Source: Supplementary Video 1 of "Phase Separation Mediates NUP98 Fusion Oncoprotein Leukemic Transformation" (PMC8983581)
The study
The authors express NUP98–HOXA9 (NHA9), a leukaemia-associated fusion of the disordered, FG motif-rich N-terminal region of NUP98 with the DNA-binding homeodomain of HOXA9, in cultured cells. They ask how its nuclear puncta form and what physical properties they have.

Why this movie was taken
It is part of the basic description of unmutated NHA9 in living cells. Human HEK293T cells, transiently transfected, express NHA9 tagged with monomeric EGFP (G-NHA9, green); no other marker is shown. Spinning-disk confocal time-lapse, 37°C. Two recordings are side by side, at different speeds: left, 113 ms per frame (played at 7 frames/s); right, 10 s per frame (played at 1 frame/s). Each has its own mm:ss clock starting at 00:00; the right one reaches 04:50. The left panel is blank in the last frame. White scale bars are shown, but their length is not stated for this movie, nor is whether the images are single planes or projections.

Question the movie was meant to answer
How do G-NHA9 puncta behave over time in the nucleus, on sub-second and minute timescales, including their positions and any encounters between them?

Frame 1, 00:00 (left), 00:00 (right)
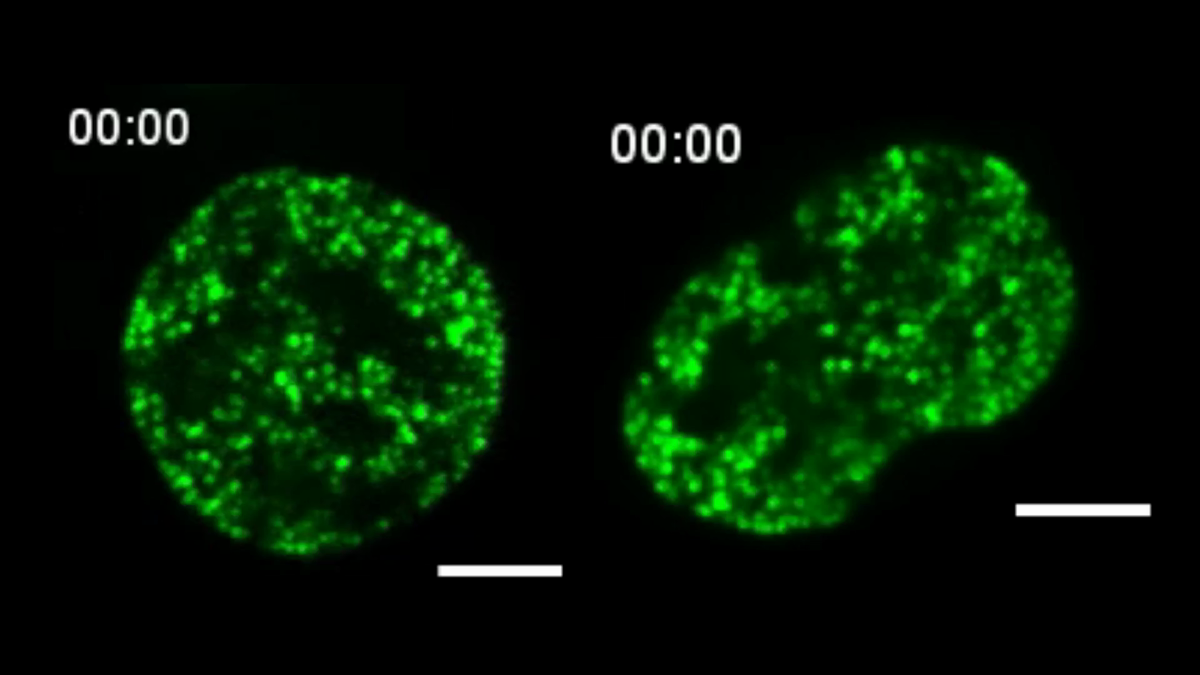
In these two HEK293T nuclei, NHA9 has already partitioned into hundreds of small puncta, so the movie will report on how established assemblies behave rather than how they first form. The fusion joins two activities. The NUP98 part is disordered and rich in FG motifs, which in normal nuclear pores attract one another weakly and help build the permeability barrier. The HOXA9 homeodomain binds DNA. On chromatin, the fusion could therefore gather more copies of itself, and in other work also transcriptional co-regulators, at target genes.

The mEGFP signal is confined to the nucleus, with almost none in the cytoplasm. A faint signal between puncta probably includes dissolved or finely dispersed protein, plus out-of-focus light. The puncta are mostly similar in size and near the resolution limit, and they crowd into some regions while sparing large dark territories. Those are probably nucleoli, though no marker confirms it. Brighter, irregular patches look like neighbouring puncta that touch or overlap without having rounded into one body, but blur could hide their boundaries.

One frame cannot separate freely diffusing droplets, which should wander and coalesce on contact, from assemblies held by chromatin, which should jiggle around fixed positions. The sub-second and ten-second recordings test this.

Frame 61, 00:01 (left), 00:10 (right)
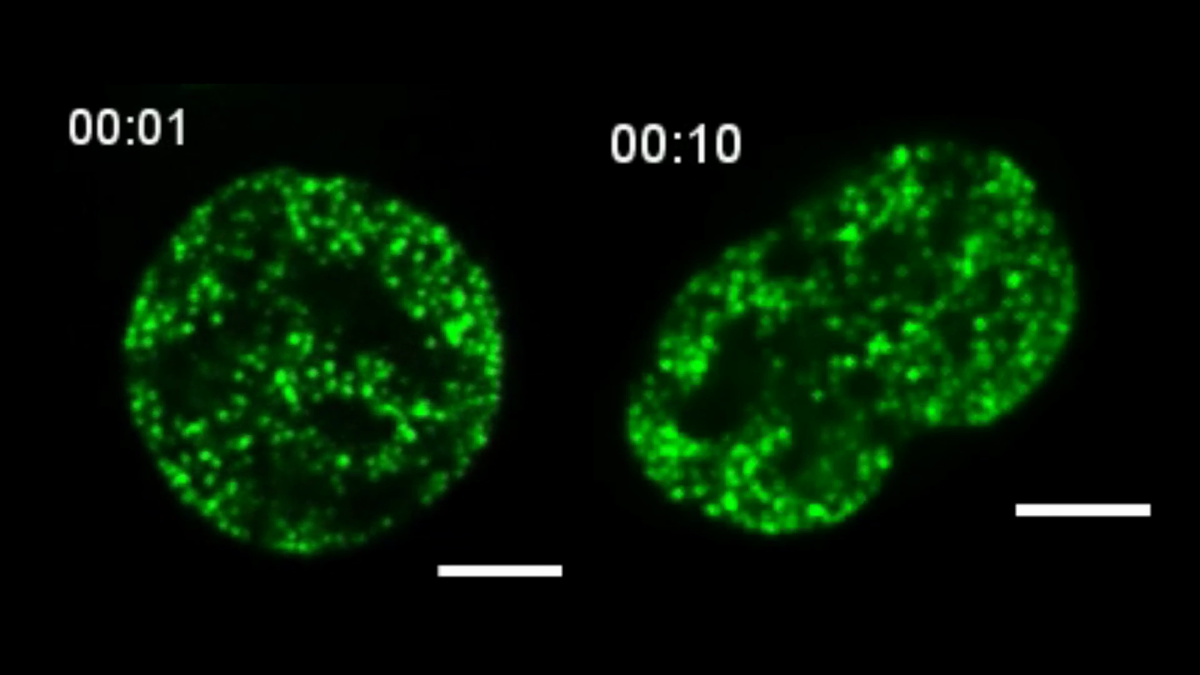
Over roughly a second, NHA9 assemblies in the left nucleus stay essentially in place. A typical punctum moves about 0.5% of the nuclear diameter, well under its own apparent width. The same clusters border the same dark territories, and no pair clearly merges into one rounder body. Small droplets diffusing freely would probably have scrambled this local pattern, so the puncta look confined. Homeodomain binding to chromatin is a likely tether, but a crowded chromatin mesh could also trap them, and one second is too short to exclude slow fusion.

In the right nucleus, a single ten-second step changes more. One notch in the outline becomes about a third shallower, while the opposite margin goes from hazy signal to sharply defined puncta. The nucleus has probably deformed, tilted or shifted in depth, bringing different puncta into focus, so those appearing there or in the interior need not be newly formed. Many clusters around the large dark territory remain recognisable, suggesting that they move with the surrounding nuclear material.

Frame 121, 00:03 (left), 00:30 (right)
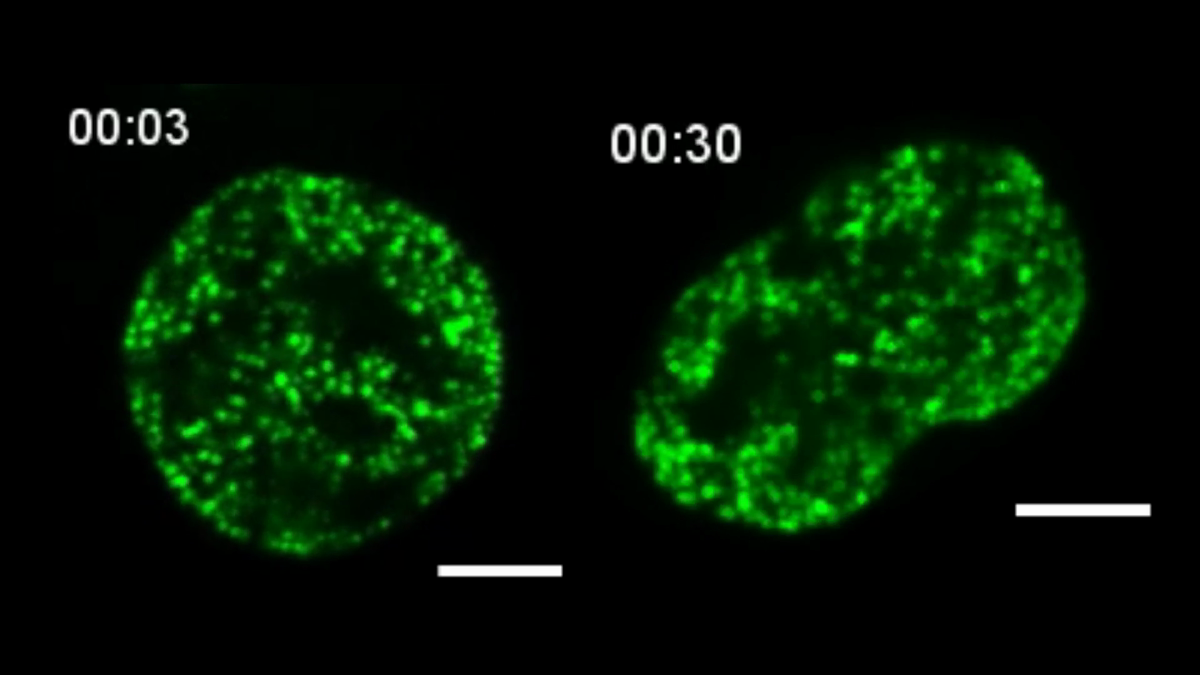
NHA9 assemblies in the left nucleus keep their positions for another two seconds. The same puncta and clusters border the same dark territories, with only slight jiggling, which strengthens the case for confinement. A few neighbours look closer together, but none clearly becomes a single rounder body.

The right nucleus gives a longer test of contact. In its interior, two adjacent puncta look joined into a short bar by 00:20 and still form a bar at 00:30, while a lobed cluster beside them also keeps an irregular outline. In this study's movie of the mutant that cannot bind DNA, two larger droplets lay side by side for about five seconds, then merged and became nearly round within about four more. A freely flowing droplet could therefore round up quickly once it starts to merge, but touching alone need not start it. The bar may be separate assemblies on neighbouring chromatin, held close but below the resolution limit, or touching bodies too viscous or too tethered to fuse.

This nucleus also keeps changing shape: the indentation between its lobes becomes smoother, and puncta along the far rim blur. Continued deformation or tilt probably carries chromatin and its puncta together through the focal plane, so this need not mean that assemblies dissolve.

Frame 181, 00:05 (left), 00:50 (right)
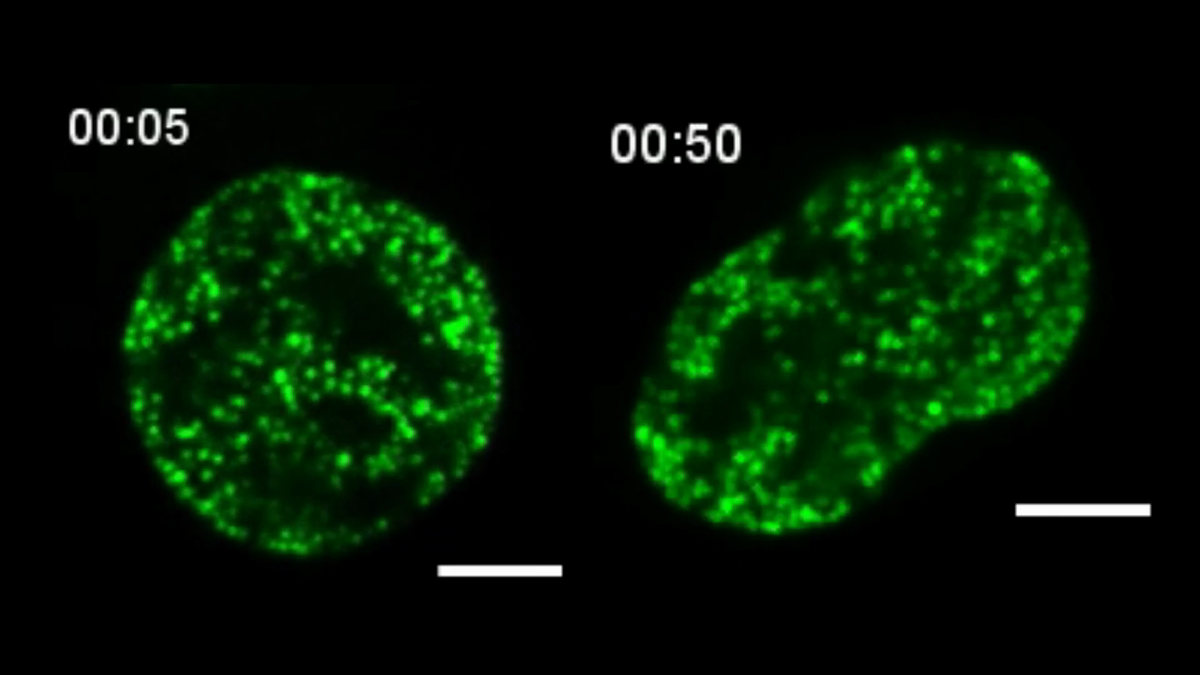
NHA9 assemblies in the right nucleus come together and loosen again without fusing. The bar-shaped pair persists at 00:40. By 00:50 it has tilted and dimmed, with its two ends unequal and partly distinguishable. The lobed cluster beside it looks more compact at 00:40, then irregular again at 00:50. Completed liquid fusion should leave one round body, so these are probably separate assemblies on neighbouring chromatin that moves them together and apart, although a change in depth could also alter their apparent overlap and brightness.

The lower lobe is still reshaping beside the indentation, where its margin draws slightly inward and a blurred patch resolves into several puncta. The overall arrangement around the dark territory survives, as expected if puncta travel with the nuclear interior.

In the left nucleus, the same puncta hold their places for two more seconds, so their motion remains local jiggling. This fits tethering or caging, but the movie cannot tell which.

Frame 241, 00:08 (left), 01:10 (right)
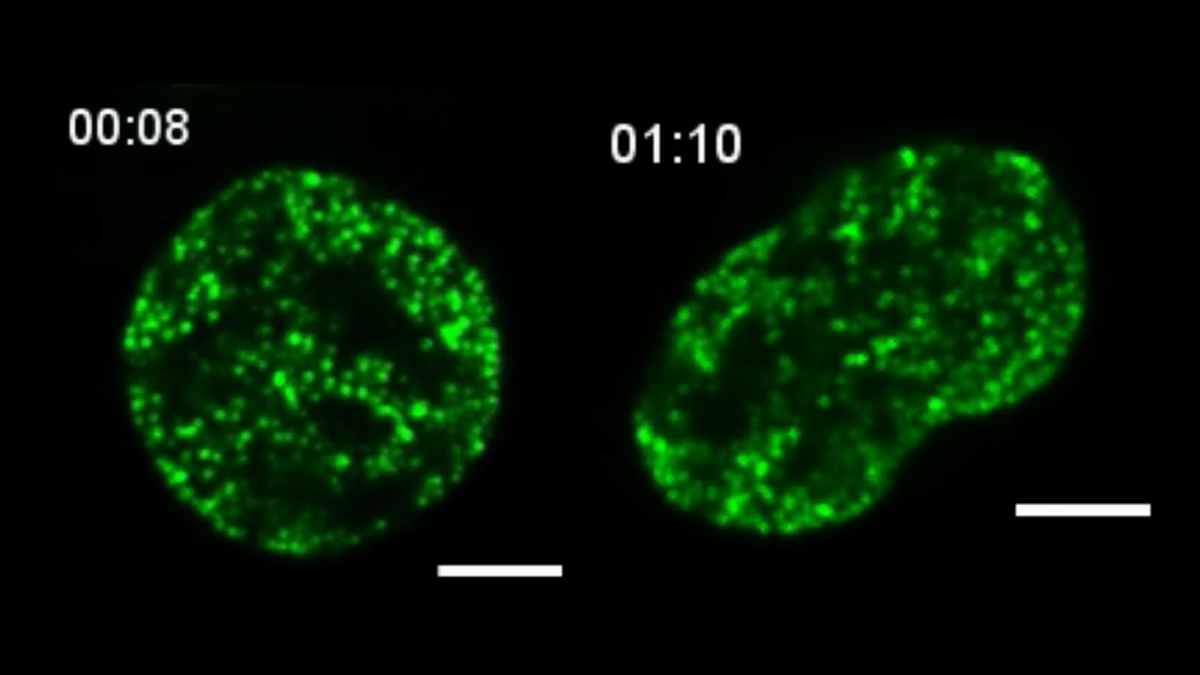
NHA9 assemblies in the right nucleus continue to meet without merging. At 01:00 the interior pair has one bright end and one dim end, yet by 01:10 it is a bright bar again. The neighbouring cluster also changes outline but stays elongated and irregular. About 50 seconds after the pair first looked joined, it has still not become one round body. This favours separate assemblies on neighbouring chromatin, or contacts too viscous or too tethered to relax. It does not exclude liquid interiors: in this study's movie of the DNA-binding mutant, two droplets appeared side by side for about 100 seconds in projection, then became one round body within 20 seconds. Shifts in depth could also contribute to the brightness changes here.

Local anchoring also holds for less crowded puncta: a lone small punctum beside the dark territory and a bright one at the indentation barely move over 20 seconds. Elsewhere, a broad patch along the upper margin of the lower lobe narrows to a taper, and puncta at the lobe's opposite edge blur, probably through continued nuclear deformation or tilt.

In the left nucleus, the puncta only jiggle in place, so confinement now extends to about eight seconds.

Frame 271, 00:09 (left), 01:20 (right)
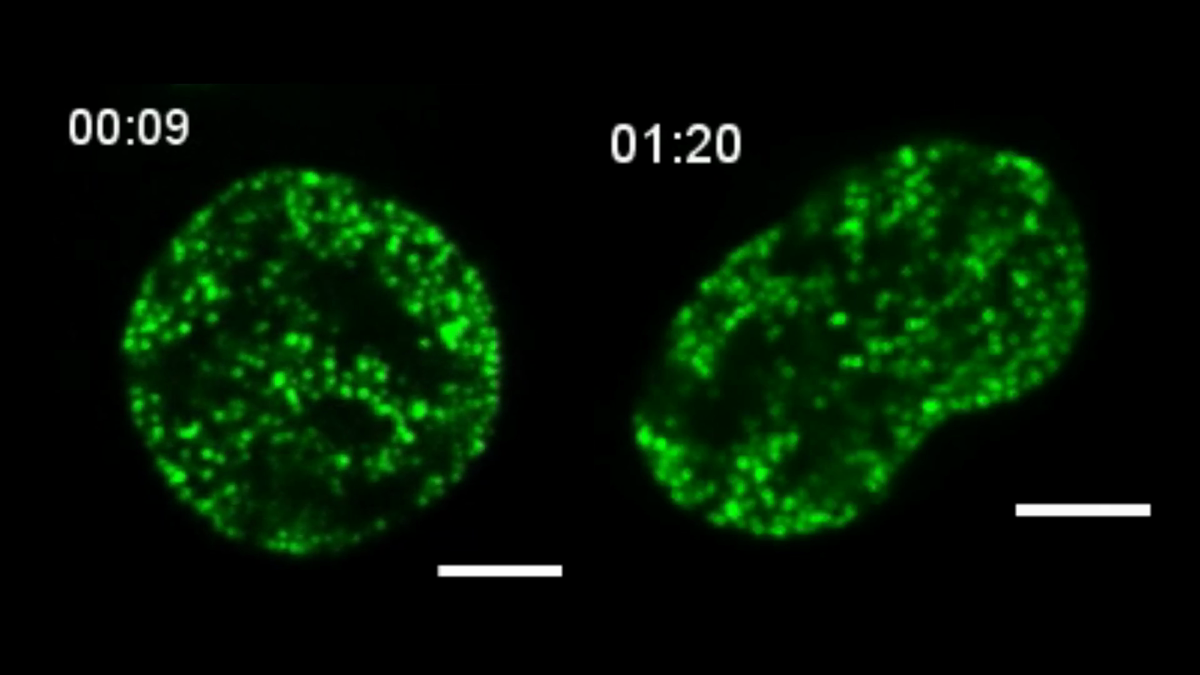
NHA9 assemblies in the right nucleus keep their local addresses while their brightness and apparent contacts change. The interior pair is still a bar with two distinguishable ends at 01:20, about a minute after its members first looked joined. The lobed cluster beside it has dimmed and loosened into several smaller puncta. Just above the pair, an isolated punctum nearly doubles in signal within ten seconds and becomes one of the brightest in that area. It is not new: it was bright at 00:00, faint at 00:20 and 00:30, and brighter again at 00:40 and 01:00. No neighbour is seen merging into it, so repeated movement through focus is likelier than lasting growth, although NHA9 recruitment within ten seconds cannot be excluded.

Nuclear deformation remains the likeliest cause of the larger changes. The lower lobe's margin beside the indentation has drawn inward and straightened, and hazy signal there has sharpened into a hooked group of puncta. Meanwhile, the lone punctum beside the dark territory has hardly moved, so the interior is not being stirred.

In the left nucleus, the puncta again only jiggle in place.

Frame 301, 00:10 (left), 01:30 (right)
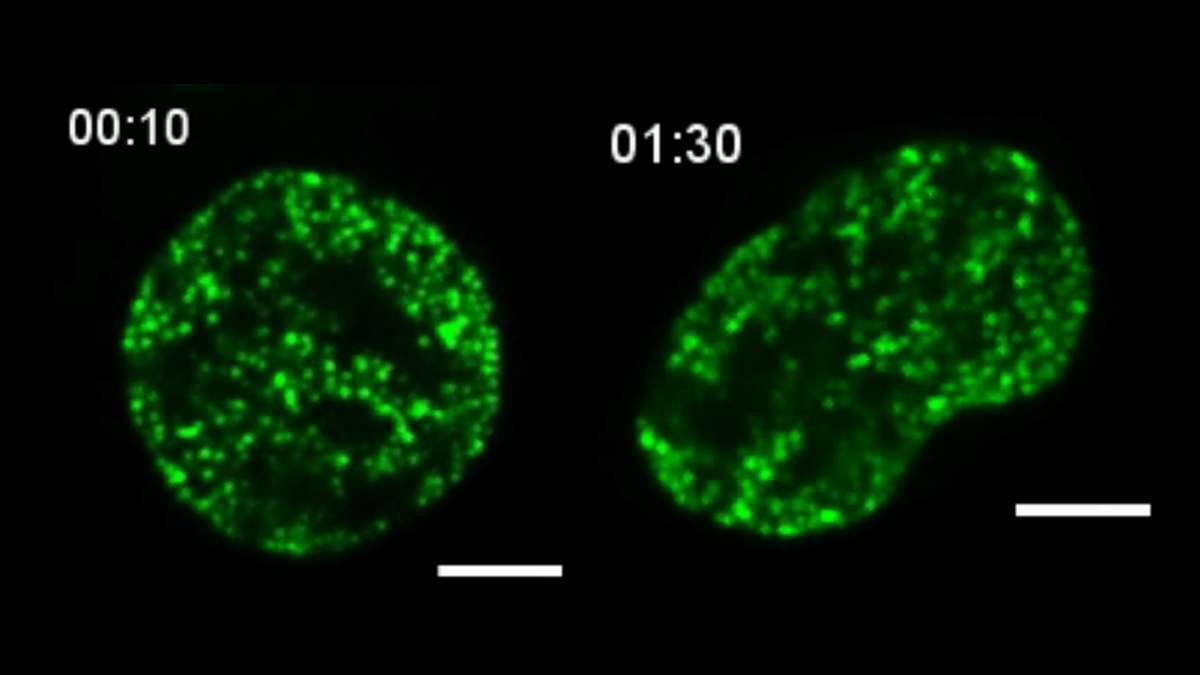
NHA9 assemblies in the right nucleus fluctuate in brightness without losing their places, and this step helps explain why. The punctum above the interior pair, which had become one of the brightest there by 01:20, loses about a third of its signal by 01:30 in nearly the same position. That returns it towards its 01:10 level rather than making it disappear. A rise and fall within about 20 seconds fits passage through the focal plane better than lasting NHA9 recruitment, although rapid protein exchange remains possible.

The pair is still a bar, now slightly tilted, about 70 seconds after it first looked joined. The loosened cluster beside it has become brighter and more compact but remains irregular, so its looser appearance was not permanent separation.

In the lower lobe, the hooked group near the indentation has blurred into haze, while a brighter patch stands out along the bottom rim. Opposite changes in neighbouring regions suggest continued tilt or deformation; the patch could be overlapping puncta, and no fusion is resolved.

In the left nucleus, puncta still only jiggle, extending confinement to about ten seconds.

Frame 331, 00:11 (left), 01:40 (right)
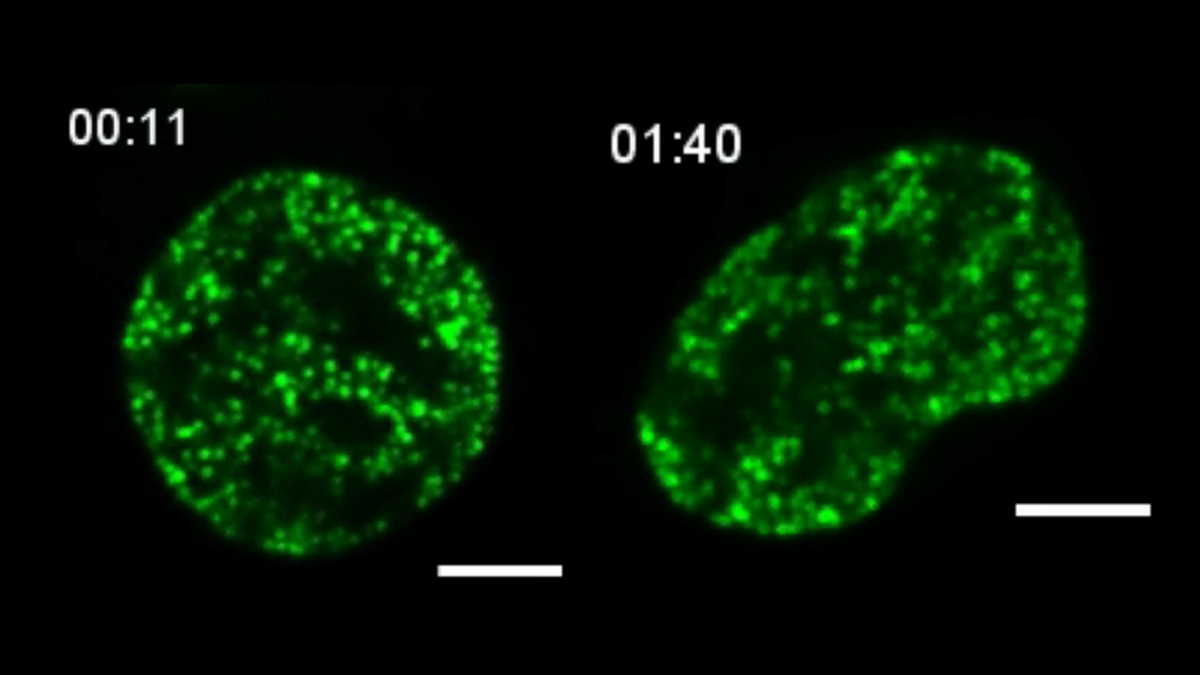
NHA9 assemblies in the right nucleus keep their neighbours while the upper lobe around them reshapes. Its outer margin draws slightly inward and the puncta along its upper stretch blur. Just inside, a row of separate puncta keeps its order and spacing, as expected if the puncta ride on a connected chromatin network rather than drift independently.

Contacts still do not end in rounding. The interior pair remains a bar with two distinguishable ends, about 80 seconds after it first looked joined. Near the outer margin of the upper lobe, a small punctum is replaced by a larger, lobed group. Neighbours have probably moved close together or into focus, and the uneven outline gives no evidence of completed fusion.

Puncta are resolved again beside the indentation in the lower lobe, where the hooked group had blurred at 01:30. This supports focal passage over dissolution, though the same puncta cannot be traced with certainty.

In the left nucleus, puncta still only jiggle in place.

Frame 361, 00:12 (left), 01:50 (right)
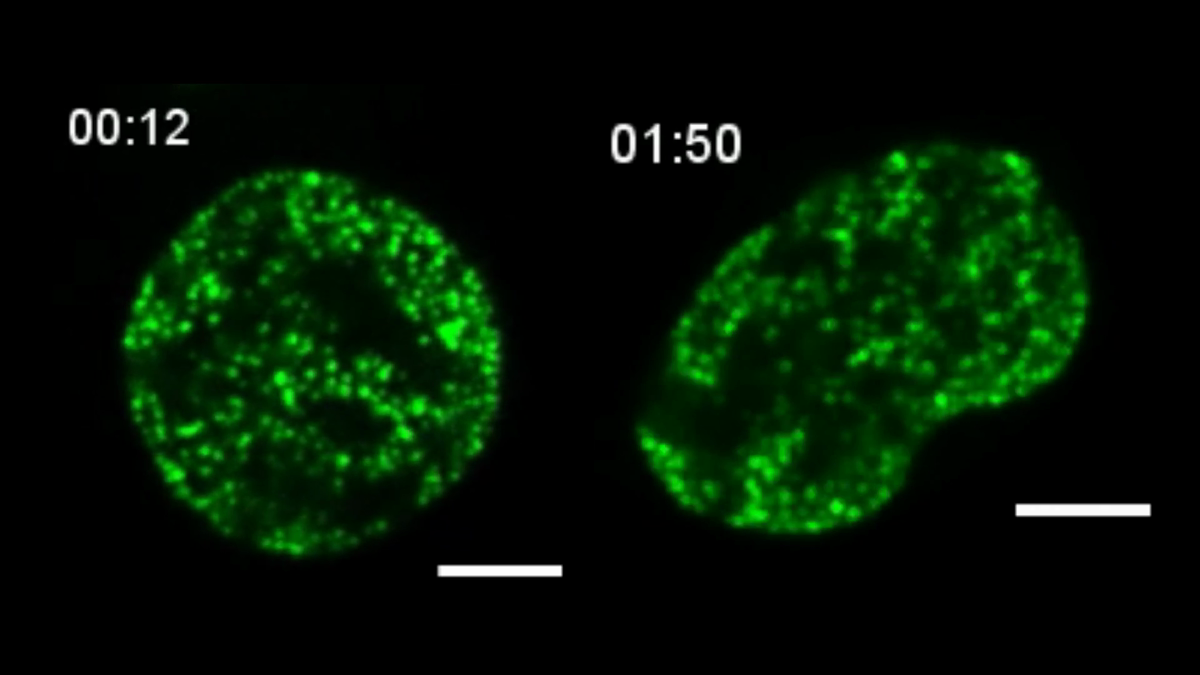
NHA9 assemblies in the right nucleus hold their neighbourhoods while the nuclear body reshapes around them. A shallow notch has opened in the upper lobe's outer margin. Along the bottom of the lower lobe, the bright patch and nearby haze have resolved into many small separate puncta beside one bright one. This supports the earlier suspicion that some large patches are overlapping neighbours rather than single bodies, although a depth shift may have brought different puncta into view.

Close contacts again give no clear fusion. The interior pair is still a bar about 90 seconds after it first looked joined. Inside the dark territory, an elongated punctum now looks smaller and round, whereas two puncta sit side by side where one stood nearby. The first could be fusion, or one of two neighbours leaving focus; with no gain in brightness and opposite changes so close together, tilt is more likely.

In the left nucleus, puncta still only jiggle in place.

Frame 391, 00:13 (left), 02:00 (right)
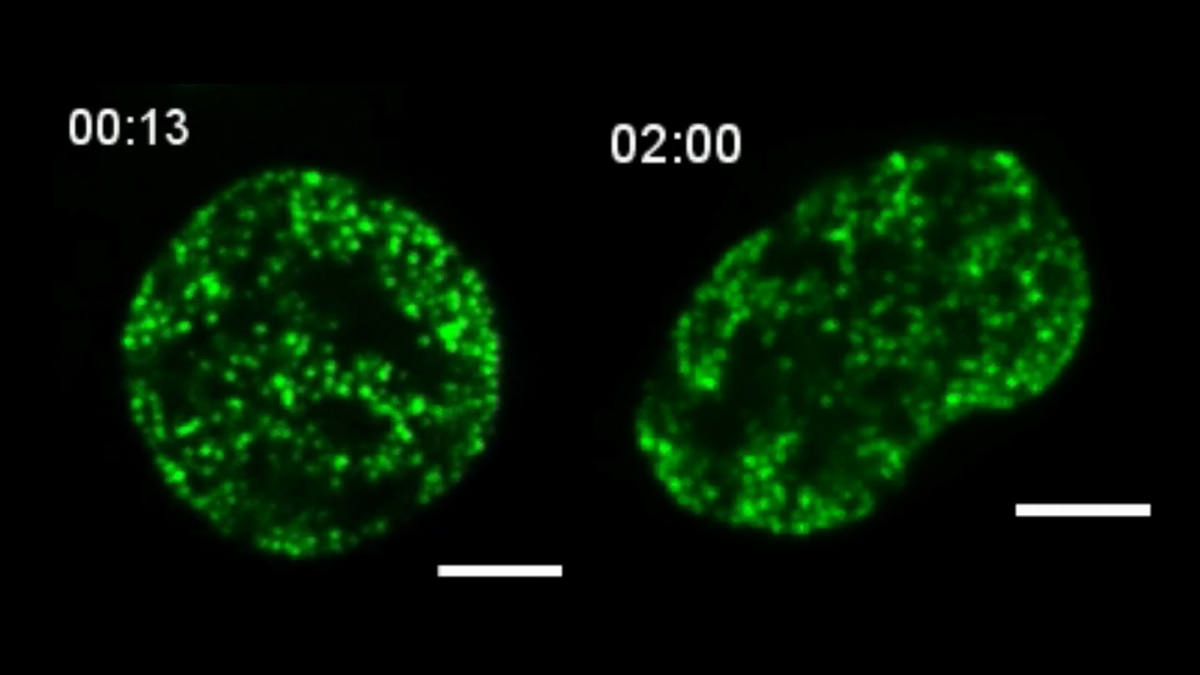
NHA9 assemblies in the right nucleus keep their places in the interior while the lower lobe is reshaped around them. The lobe's margin beside the indentation pulls inward and flattens. A hooked group of puncta comes into view there, and the many separate puncta and the bright one seen along the bottom at 01:50 can no longer be matched. Several isolated puncta in the dark territory hardly move over the same ten seconds, so the deformation is probably local and shifts which puncta are in focus.

The long-lived interior pair changes sharply. Its bright bar fades to one modest punctum with a faint partner, and the cluster beside it loosens into dimmer, separate puncta. The pair has gained neither brightness nor roundness, so this is not fusion. A shift in depth would dim both groups together, although some loss of NHA9 is possible. At the end of the upper lobe's rim cluster, puncta gather into a brighter but angular patch. Neighbours crowding and loosening with chromatin, or overlapping differently in depth, would explain this better than liquid fusion.

The upper lobe's outer notch has smoothed away, so it was transient. In the left nucleus, puncta still only jiggle in place.

